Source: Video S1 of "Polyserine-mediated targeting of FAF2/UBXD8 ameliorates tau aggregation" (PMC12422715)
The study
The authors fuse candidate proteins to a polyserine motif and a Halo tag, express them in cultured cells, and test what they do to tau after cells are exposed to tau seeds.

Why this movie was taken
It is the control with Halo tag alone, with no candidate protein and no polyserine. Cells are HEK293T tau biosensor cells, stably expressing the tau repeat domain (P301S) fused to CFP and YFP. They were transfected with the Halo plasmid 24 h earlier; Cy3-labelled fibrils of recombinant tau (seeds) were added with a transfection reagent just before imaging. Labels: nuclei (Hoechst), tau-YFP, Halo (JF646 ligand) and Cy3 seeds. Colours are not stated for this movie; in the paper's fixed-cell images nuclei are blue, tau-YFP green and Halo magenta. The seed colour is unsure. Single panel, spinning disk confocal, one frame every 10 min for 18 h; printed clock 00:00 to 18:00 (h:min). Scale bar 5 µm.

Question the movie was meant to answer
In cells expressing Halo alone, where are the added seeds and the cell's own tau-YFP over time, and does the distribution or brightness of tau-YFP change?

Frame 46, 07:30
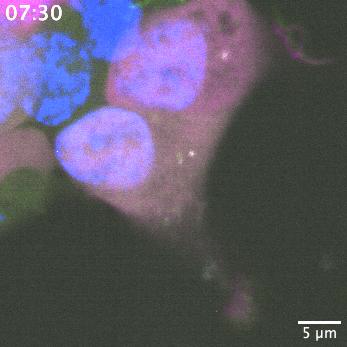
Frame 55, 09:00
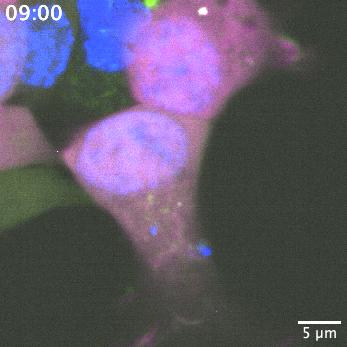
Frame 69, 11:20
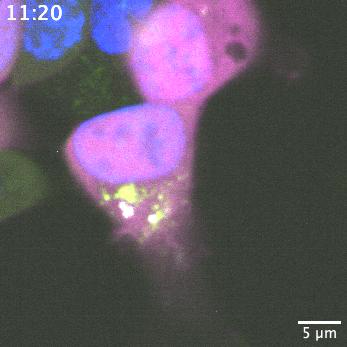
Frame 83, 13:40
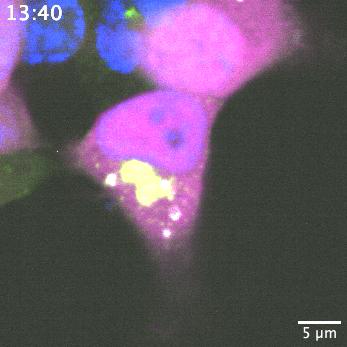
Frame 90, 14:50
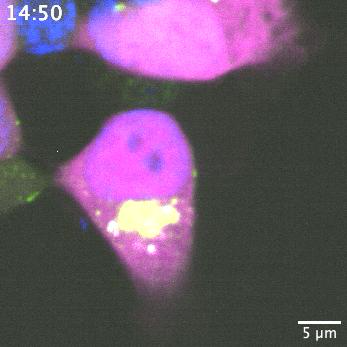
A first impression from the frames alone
Two kinds of start within one inclusion: small tau-YFP foci first, then a second group against a newly arrived large seed complex. Tau-YFP foci lie beside the nucleus by 09:00-09:10, before the first large seed complexes appear at the front (09:20-09:40). A second group of foci is then built against a complex that had just moved inward (10:50-11:20), and the groups join by about 12:10-12:20. Small seed-like points were near the first site at 07:20-07:30. Inference: small fibrils may be the efficient templates, while large complexes add later sites or are simply caught by a reaction already spreading. In that reading the brightest seeds are not the ones that start conversion.

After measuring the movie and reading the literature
One tau clump starts away from bright seeds
In one cell, the first specks of the cell's own clumped tau appear beside the nucleus about 20 minutes before a large bright seed is visible in the imaged plane, about 8 µm away; but three of the five clumps whose start could be judged began on a visible seed, and a single plane cannot show what started this one.

Where does a tau inclusion begin in a cell that has taken up labelled fibrils? The tests that would settle the cause could not be run: raw seed signal at the first focus, depth, and seeds sorted by size. What follows is an order of events in one cell. Over all movies it is not the rule: 2 of 5 starts were away from a bright seed, 3 of 5 on one.

Seen: a YFP-coloured focus beside the nucleus can be followed backward from the growing inclusion to 09:00. A large seed complex first enters the plane at 09:20, about 8 µm away. The gap closes from 7.9 µm at 09:40 to zero at 11:00, while the focus grows about tenfold before contact. A stricter mask loses the focus at 09:20-09:30. Raw detector hits before 09:00 are no denser than in the neighbouring Halo cell, although that cell's hits all lie on bright clipped objects. So the focus is sound from 09:10; earlier specks are not established.

The second group is less clear. YFP touches a later complex by 10:50, and two bodies become one by 12:00. Weak spots already lay on that side, so the complex may have been caught by a spreading reaction.

Untested: that small fibrils are the efficient templates. Small seed dots are in this cell from 07:20, but none can be followed to a focus, and the first focus has no measurable seed signal. In S2 many small dots stay without YFP for hours. In S2's neighbour and two S4 cells YFP is on or against a bright seed when first seen. S2's Halo-positive cell resembles the finding, but there the start is at a polyserine assembly that the paper shows to hold a dim seed.

The main rival is depth. Faint white material is at the front from 07:30, and a Hoechst-positive body is about 2-4 µm from the first focus at 08:40-09:00, in a one-plane movie.

The paper uses this cell in Figure 4A and says seeds nucleate YFP-tau that stays associated with them. Passages read do not mention earlier foci; Figures S1-S13 were not available. The nearest paper opened finds Cy3 in nearly all cytoplasmic aggregates at 24 h. What is left as new is the timed order in one inclusion: a caution about using the brightest seed as time zero, not a mechanism.

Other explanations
1. A large seed complex above or below the plane (about 35%). FOR: one plane, 20x NA 0.75, every 10 min. Faint white material is at the front from 07:30-08:10. Hoechst-positive bodies are at the front from 08:20, beside where white complexes later appear, and one is about 2-4 µm from the first focus at 08:40-09:00. AGAINST: that body has almost no red or green signal, and no white haze is seen at the focus. Not testable without depth.

2. Second group only: one spreading reaction that caught the second complex, rather than a new start (about 50%; compatible with the best explanation or rival 1). FOR: weak YFP on that side before contact. AGAINST: YFP collects at the rim of the second complex about 30 min after it is inside; the third complex cannot be timed.

3. YFP in lysosomes, or autofluorescence (about 5%). AGAINST: the focus grows into the inclusion. No lysosome marker exists in the movie.

4. Noise, colour fringe or clipping (about 5% for the focus from 09:10; much likelier for specks before 09:00). FOR: raw hits in the neighbour are as frequent; ruffles show colour fringes. AGAINST: those hits are all on bright clipped objects.

5. Template received from the adjacent non-Halo cell, which has YFP aggregates from about 08:10 (about 5%). No transfer seen; not tested.

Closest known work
Nearest: PMC12934672 (opened, passages). Same: Cy3 seeds lipofected into the same kind of biosensor cell; essentially all cytoplasmic aggregates contain Cy3 at 24 h, and nuclear aggregates without seed arise by secondary seeding. Differs: order of seed and YFP within one cytoplasmic inclusion is not given in passages read. What is left as new: only the timed order in one inclusion.

PMC9934293 (opened): same: live imaging of where aggregates start, near polyserine-containing assemblies or independently. Differs: passages read use brain-extract seeds, with no seed-versus-focus order.

PMC7661158 (opened): same: sonicated, smaller fibrils seed better (without transfection reagent). Differs: bulk assay.

PMC7721367 (opened): same: labelled fibrils and YFP inclusions followed live, partial colocalisation. Differs: population imaging every 30 min.

PMC13671035 (opened, few passages; abstract): same: uptake and seeding are separable. Differs: genetic screen.

PMC12926022 (opened, few passages; abstract): same: polyserine assemblies become aggregation sites through seed localisation, as in S2. Differs: needs polyserine.

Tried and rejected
Linking small white dots to the first focus: rejected, movement between frames exceeds their spacing. Starting the first focus at 08:00: rejected, chain secure only from 09:00. Counting raw detector hits as proof before 09:00: rejected, the neighbour's raw rate is higher. YFP inside large complexes: not measurable, clipped. The YFP mask as a general detector: it also fills plain cytoplasm at 03:10-04:10 and took a 45 px patch near the cell's front at 09:50. Automatic tracking of the S4 seed: rejected, it jumps between objects, so S4 is judged by eye. Four-dye unmixing: four dyes in three display channels.

